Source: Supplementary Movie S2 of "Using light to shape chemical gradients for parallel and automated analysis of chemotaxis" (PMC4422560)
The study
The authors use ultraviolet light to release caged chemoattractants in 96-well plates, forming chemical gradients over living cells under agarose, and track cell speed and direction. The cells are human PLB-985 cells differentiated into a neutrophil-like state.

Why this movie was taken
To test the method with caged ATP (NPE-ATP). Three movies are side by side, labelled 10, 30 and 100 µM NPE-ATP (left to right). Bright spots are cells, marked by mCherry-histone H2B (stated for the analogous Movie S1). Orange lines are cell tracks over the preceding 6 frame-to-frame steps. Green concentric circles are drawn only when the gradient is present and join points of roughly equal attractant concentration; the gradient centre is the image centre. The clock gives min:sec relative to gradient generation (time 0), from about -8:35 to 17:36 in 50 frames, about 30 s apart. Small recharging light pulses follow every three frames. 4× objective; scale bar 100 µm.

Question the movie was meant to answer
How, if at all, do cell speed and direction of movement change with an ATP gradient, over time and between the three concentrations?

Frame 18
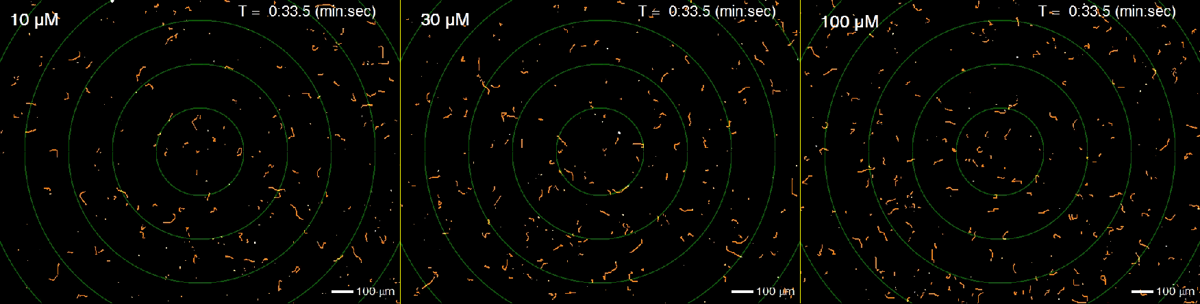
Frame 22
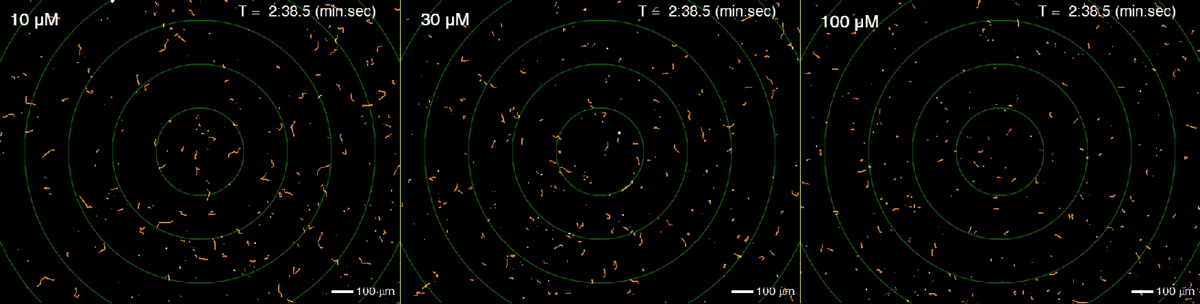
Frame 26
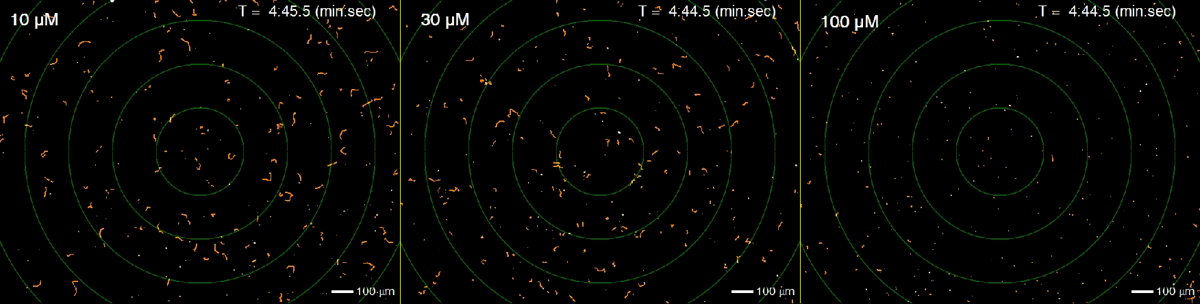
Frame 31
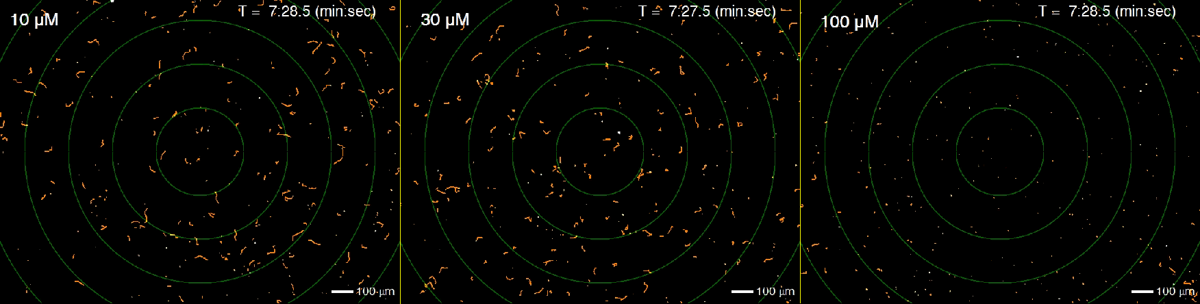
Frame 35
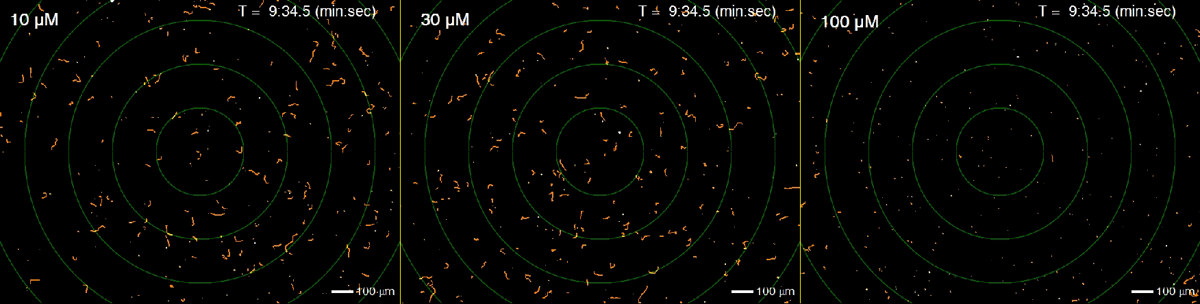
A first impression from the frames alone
Cells at both doses stop in the same minute, but only 30 µM cells escape. Frames and notes: new movement falls between 0:33 and 1:02 in both wells. At 30 µM it rebounds to about 70% by 2:08 to 2:38 and to baseline by about 7:00; at 100 µM it stays near a tenth for more than 16 minutes, and 10 µM shows no change. Established: P2Y2 responds to ATP at low micromolar levels or below, so a threshold between 10 and 30 µM fits P2Y2 poorly unless only a small fraction is uncaged. P2Y11, which is less sensitive and can raise both calcium and cAMP, exists in human neutrophils. NPE photolysis also yields a thiol-reactive nitroso ketone. Inference: a second receptor, an adaptation mechanism overwhelmed at high dose, or injury could produce the fork. The fMLF movie is a weak control because its cage differs and its by-product level was probably much lower.

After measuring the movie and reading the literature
ATP dose sets how long neutrophil-like cells stop
In one movie, most neutrophil-like cells stop within about a minute of ATP release at the two higher doses; at the middle dose they restart within minutes, at the highest dose the centre stays stopped for at least 16 minutes, and a minority of cells at the edge of that same well move.

What cannot be settled comes first. Cause is untested: there is no inert-cage, direct-ATP, antagonist or viability control, and one well was filmed per dose.

Neutrophil-like cells crawl randomly until light releases ATP over them. The first reader saw the 30 and 100 µM wells stop together, then part. That is seen. New track per frame at 1:02 is 0.32 of baseline at 30 µM, 0.16 at 100 µM and 1.28 at 10 µM; 30 µM is back near 1 by 7:28, while 100 µM stays at 0.06-0.31. Nuclei alone agree: inside the fourth circle, 275 of 317 at 100 µM are still in place between frames 26 and 50, against 177 of 354 at 10 µM and 180 of 363 at 30 µM, with no image drift. The fMLF movie shows no stop, though its ligand and cage differ.

The word 'only' in the title needs narrowing. At the edge of the 100 µM well just 28 of 63 nuclei stay in place, and some tracks run there. Three results limit this. Edge movement recovers to only 0.28 of baseline, with about 7 long tracks against 23-26 before. The rise from early to late is weak (p = 0.046, uncorrected). And the other wells also keep fewer nuclei at their edges, 29 of 81 and 21 of 54, although the inner-to-edge contrast is far smaller there. Supplementary Fig S7 shows the same well in a wider field (matching central nuclei), with a plainly motile ring outside the arrested centre. The movie crops most of that ring away. If released ATP follows the fluorescein profile, the edge sees a dose between the two centres, and arrest duration may simply rise with local dose. That is inference. Whether the ring cells stopped first is unknown.

The behaviour is already published. The text describes stopping at high ATP that fMLF does not cause; Fig 6A plots the 30 µM dip and recovery, and Fig 6B the slower 100 µM mean, over eight wells. What remains is a measurement of shared onset and of the radial difference.

Mechanism stays open. Steady nuclear brightness is weak evidence against injury, and a cage by-product would follow the same light profile. P2X7 and P2Y11 block tumour endothelial migration above 20 µM ATP, but P2Y11 loss slows zebrafish neutrophils. The argument from P2Y2 sensitivity fails while the released fraction is unknown. The decisive tests are inert NPE photolysis at 100 µM, direct ATP, and washout with a viability dye.

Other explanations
1. Injury or by-product of the NPE cage (about 0.25). For: scales with cage and light, no inert-NPE control, and it would follow the same radial light profile. Against, weakly: brightness of stationary nuclei is steady, 104 to 103 from frame 26 to 50, and 30 µM cells recover. Nuclei do not report viability, so it is not excluded. UV alone is unlikely, as the 10 µM well does not stop (assuming the same exposure).
2. A second, less sensitive receptor, P2Y11 or P2X7 (about 0.2, a sub-case of the best explanation). For: both mediate ATP block of tumour endothelial migration above 20 µM (PMC5009337). Against: other cells, slow assay; P2Y11 loss slows zebrafish neutrophils (PMC11108927). Untested.
3. P2Y2 signalling with slower desensitisation or slow ATP clearance (about 0.3, also a sub-case). Fits graded duration; untested.
4. The first reader's threshold argument against P2Y2: weak, since labels are caged ATP and the released fraction is not given in the passages read.
5. Tracking, drift or drawing artefact (under 0.02): the inner-field arrest holds for nuclei alone with no image shift.

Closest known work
Nearest: PMC4422560 (opened), the source, which reports the stop and plots the 30 µM dip and recovery. What is left is only a measurement: onset by 1:02 in both wells, and 275 of 317 inner against 28 of 63 edge nuclei in place at 100 µM (Fig S7 already shows the picture).
PMC5009337 (passages opened): ATP above 20 µM inhibits tumour endothelial migration through P2X7/P2Y11 and cAMP. Same dose range; other cells, slow assay, no restart.
PMC7372224 (passages opened): ATP sensing and calcium entry at zebrafish wounds; calcium ionophore makes neutrophils arrest. In vivo; no dose series or restart in the passages read.
PMC11221114 (passages opened): raised extracellular ATP disrupts neutrophil chemotaxis (cites Li 2017, not opened). No rapid stop and restart in the passages read.
PMC11108927 (passages opened): P2Y11 loss slows zebrafish neutrophils, opposite to a P2Y11 stop.
PMC6090850 (word search): no match for P2RY, P2RX, purinergic or ATP, so receptor expression is unsettled.

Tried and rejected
Stage shift or focus jump: shift 0.0 px. Dimming of arrested nuclei: not seen, 104 to 103. Full recovery at the 100 µM edge: not supported, 0.28 of baseline. Border loss as the whole cause of the edge difference: unlikely, since 19 of 43 remain in place when nuclei near the border are dropped, and edge-band nuclei inside 176 px persist at 0.79; but the other wells show a smaller fall in the same direction (odds ratios 1.5 and 2.0 against 10.7). Radial order of recovery at 30 µM: none consistent. Ten literature searches found no other paper reporting rapid ATP stop and restart in neutrophils; they match open titles and abstracts only.

